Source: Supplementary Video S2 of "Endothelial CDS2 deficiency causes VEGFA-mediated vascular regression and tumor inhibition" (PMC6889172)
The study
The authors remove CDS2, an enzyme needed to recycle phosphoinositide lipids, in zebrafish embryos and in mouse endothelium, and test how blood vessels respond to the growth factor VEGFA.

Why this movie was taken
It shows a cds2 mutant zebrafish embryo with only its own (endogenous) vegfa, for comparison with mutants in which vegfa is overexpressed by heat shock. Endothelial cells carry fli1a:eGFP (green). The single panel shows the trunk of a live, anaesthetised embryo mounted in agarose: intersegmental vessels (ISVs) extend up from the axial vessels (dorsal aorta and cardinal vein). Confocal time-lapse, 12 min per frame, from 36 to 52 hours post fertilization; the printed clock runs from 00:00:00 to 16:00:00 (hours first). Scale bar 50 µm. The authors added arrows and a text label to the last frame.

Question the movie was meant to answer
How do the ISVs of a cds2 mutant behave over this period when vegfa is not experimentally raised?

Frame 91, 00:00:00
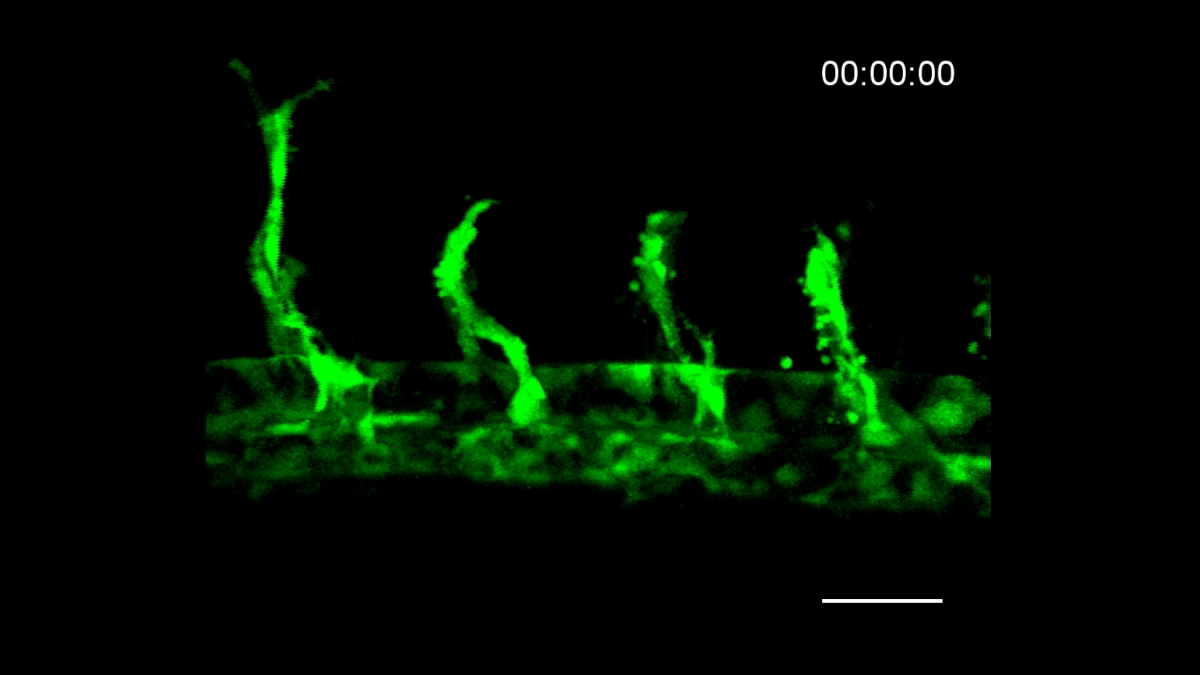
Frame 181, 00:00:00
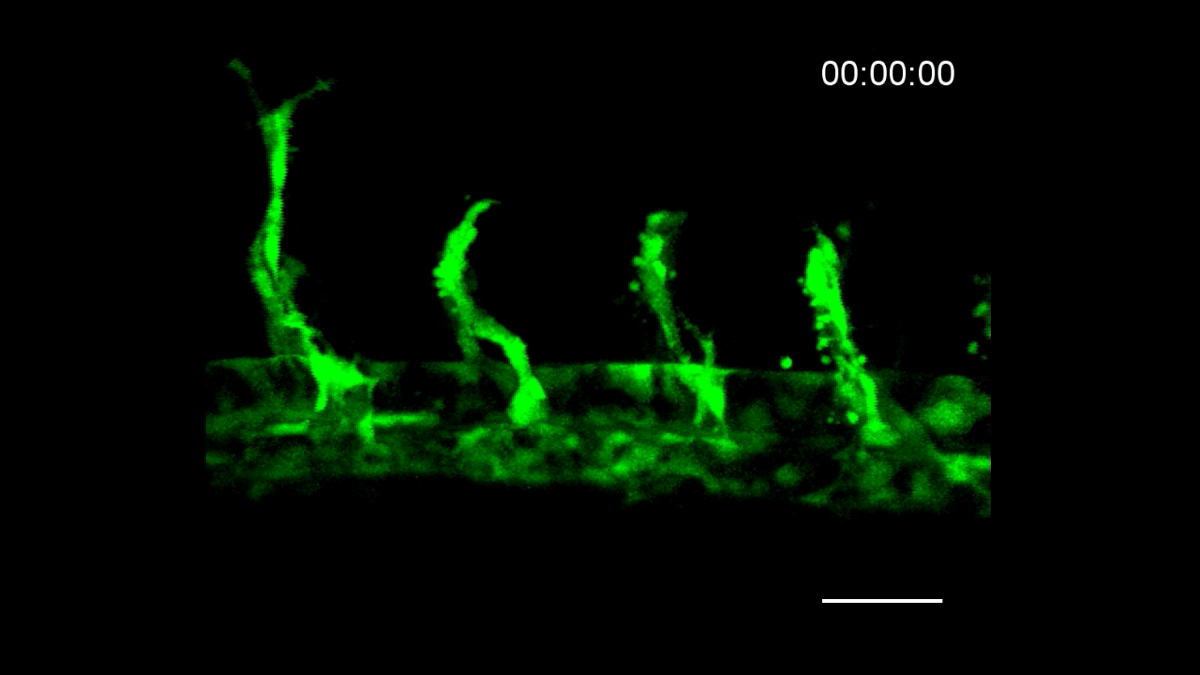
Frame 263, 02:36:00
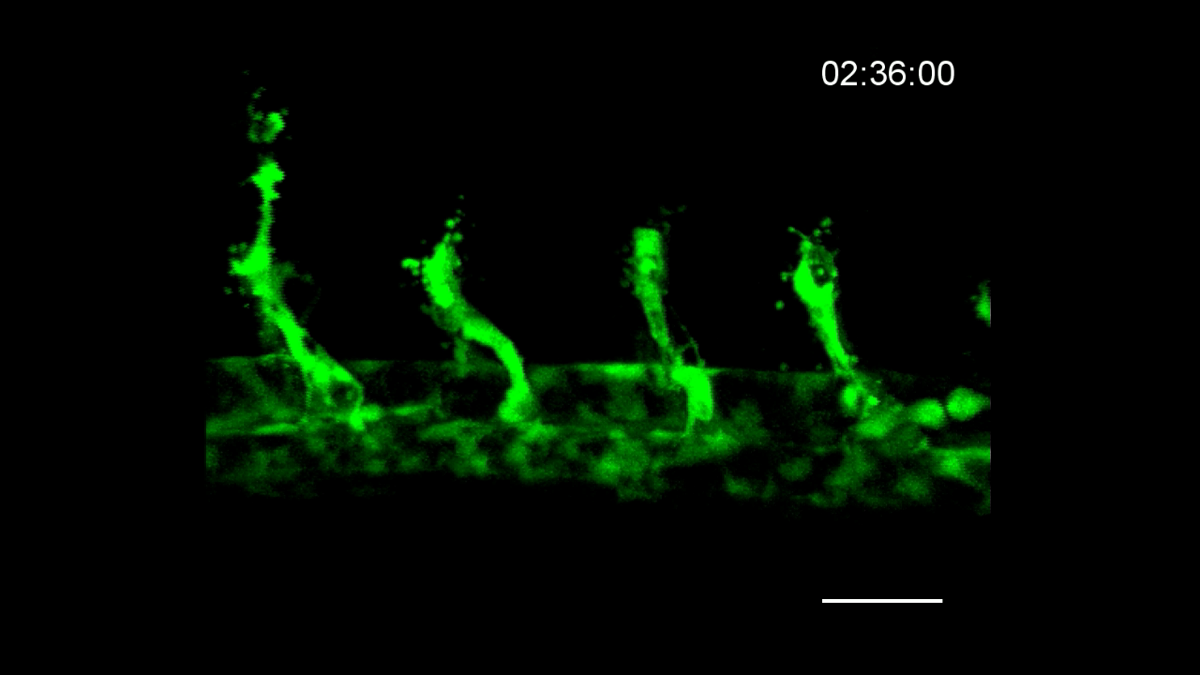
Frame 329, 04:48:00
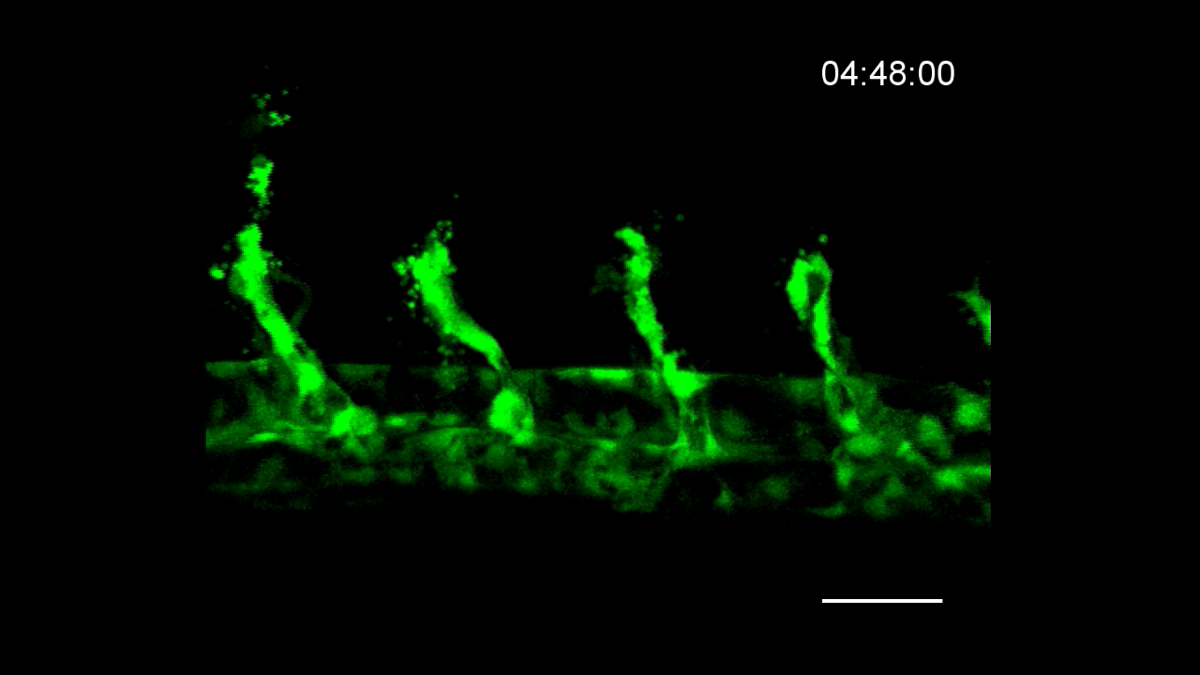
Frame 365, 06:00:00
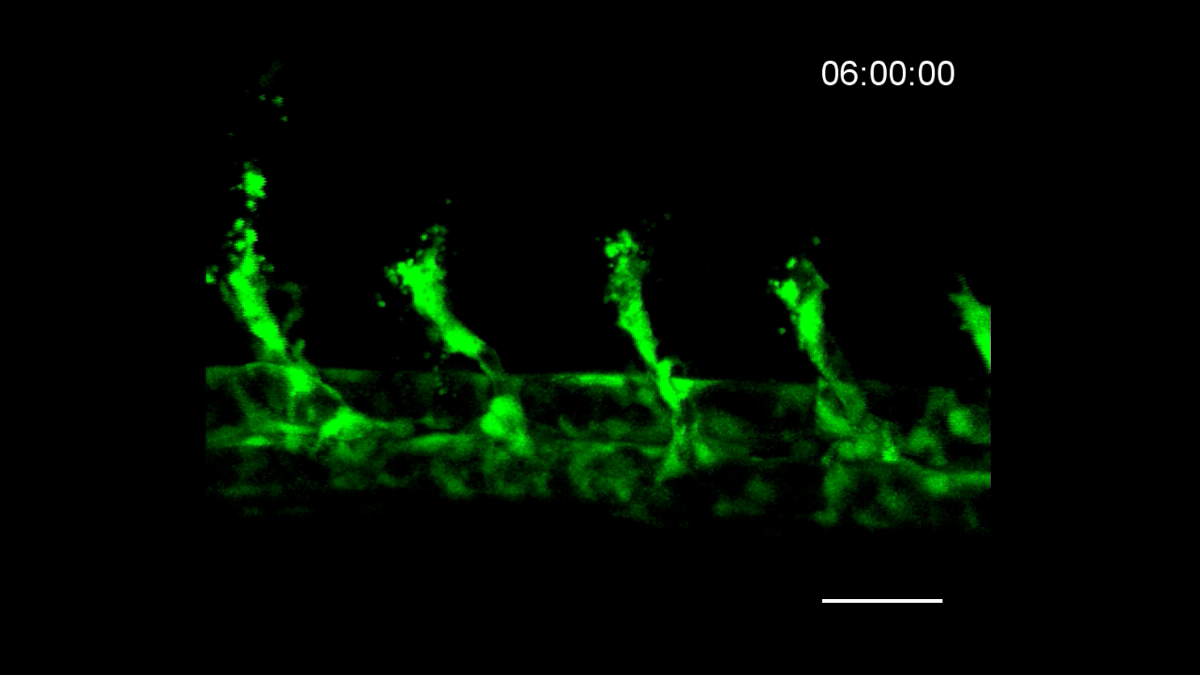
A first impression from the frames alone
The tallest ISV blebs mid-stalk, at its neighbours' tip height, before its distal part breaks off near that level. Seen in frames: from 00:24 to 01:12 knobs and small loops cluster on the tallest stalk at about the height where the other ISVs end, while the segment above is still fairly smooth. The distal part becomes ragged at 01:48, breaks into clumps by 02:24-02:36, and leaves an attached stump close to neighbour height by 03:36. This qualifies the notes' distal-first account: the weak point may be a place along the sprout, with the dorsal segment lost after it. Inference: the boundary near the myoseptum may have different Vegfa levels, matrix or guidance cues, or it may be a junction between tip and stalk cells. Only one ISV extended past this level, so chance is a real alternative.

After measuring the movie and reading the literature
Tall mutant sprout blebs below where it snaps
In one zebrafish embryo lacking an enzyme of lipid recycling, the single tall vessel sprout became knobbly along its bulky lower half before its slender outer part fell to pieces, and it came apart about 20 µm above the main cluster of knobs, near a thin neck already present when filming began; the cause was not tested.

Tests that would decide the cause are missing: this movie has no nuclear, junction, death or myoseptum marker, and only one ISV (1 of 4 measured) is tall. What follows describes that vessel.

A cds2 mutant cannot recycle phosphoinositides properly, and the paper reports that its vessel cells retract and die under Vegfa. Does the tall sprout fail first at the level where its neighbours end?

The order of shaft breakdown is real in this vessel. The lower half, 20-50 µm above the aorta, roughens between 48 and 96 min, while 50-90 µm stays nearly smooth until about 132 min. The distal part breaks up at 02:24-02:48. Against a clean 'middle first' account, the lower half already held two overlapping profiles at 00:00, its roughness first fell from 1.6 to 1.1, and the tip's filopodia shortened from about 36-84 min, with tip-side blebs at 84-96 min.

The positional claim fails for the blebs. They centre near 39 µm; the three neighbours' tips are at 53-68 µm. All three neighbours carry knobs or particles on their flanks from the first frame. The break is a separate site: gaps open at 103-108 and 84-90 µm, then the neck parts at 57-66 µm. That is near neighbour tips, the one result favouring a shared level, but also near an early waist, 70 µm up and 4.9 µm wide at 00:00, which thinned to 3.1 µm at 66 µm. The stump flickers as strands reconnect, then falls to 45 µm by 07:36 and 37 µm by 08:48.

Elsewhere the evidence is mixed. In Video S1, with vegfa overexpressed, 1 of 5 ISVs partly resembles this sequence and 4 of 5 do not. Fig. 1g shows one similar ISV, with a blebbing bulge near 39 µm beside a far shorter neighbour. So the sequence can occur without matching neighbour height, but it is no rule.

The likeliest account, about 0.6, is apoptotic-like blebbing and fragmentation in a sprout of few cells. Death is inferred from shape: TUNEL was shown only with vegfa overexpression, and CDS2 siRNA did not cause apoptosis in HUVEC. A cell junction, a myoseptum effect and phototoxicity remain untested.

Apoptosis, retraction and survival to the myoseptum are in the paper; thinning before detachment and blebbing in pruning are known. New is only the measured order in one vessel. Figs 2-7 and S2-S8 were not opened. Interest is low.

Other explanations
(1) A myoseptum boundary (Vegfa, matrix or guidance) sets the break: 0.15. For: the neck gap at 57-66 µm is near neighbour tips (55-61 µm); the legend says ISVs remain 'to myoseptum'; the authors invoke a ventral-low, dorsal-high vegfa gradient. Against: blebs lie 14-29 µm below tips; first gaps are 20-45 µm above the neck; the stump later drops to 37-45 µm. Not tested: no myoseptum marker.
(2) A tip/stalk cell junction parts: 0.15, compatible with the best explanation. For: early waist and two profiles. Against: the waist (66-70 µm) is above where the profiles overlap (about 35-50 µm), so it may lie inside one cell. Not tested: no junction marker.
(3) Phototoxicity or mounting: 0.08. For: widespread blebbing, and no wild-type eGFP movie. Against: blebs on 3 of 3 neighbours in the first frame; axial vessels persist. Not excluded.
(4) Display, focus or splice artefact: 0.02. Annotated pauses are repeated frames, but the interval has regular frame changes.

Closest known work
Nearest: PMC6889172 (source, opened): same mutant, apoptosis, reverse migration, survival to the myoseptum, and a similar sequence pictured in Fig. 1g. Left as new: only the measured bleb-then-neck order and heights in one ISV without vegfa OE.
PMC3795766 (opened, passages): eye vessel becomes partly unicellular before detaching, 1-2 of 3-4 cells die; same in thinning plus death, differs in wild-type, flow-linked pruning.
PMC6031709 (opened, passages): blebbing and apoptotic bodies in 8 of 55 brain vessel prunings; same morphology, different vessel, no break site in the passages read.
PMC7058007 (opened, passages): CDS2-deficient endothelium with VEGF; CDS2 siRNA not apoptotic in HUVEC; no ISV break sequence in the passages read.
PMC3471071 (opened, one passage): stalk cells maintain connectivity; no breakage in that passage.
PMC4401649, PMC4401640 (abstracts only): cell rearrangement in regression.

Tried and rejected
Bleb height equals neighbour tip height: rejected (about 39 vs 53-68 µm). Cut at the bleb level: rejected, the neck gap is about 20 µm higher and distal gaps come first. Stump held at the neighbour level: rejected, it shortens further. My first report called the other S1 ISVs unbroken: corrected, since the fourth S1 ISV shows particles beside its bulge at about 52 µm at 00:00 and beads at about 70-75 µm beyond a body ending near 64 µm at 01:24, and the rightmost narrows near its base at 11:48 (by eye). First attached-tip measurement returned zeros because it used the largest component; redone tied to the aorta. A check stopped on a script error after printing scale and annotation values. Not run: S1 break-height tracking, threshold-90 check, repeat with markers.

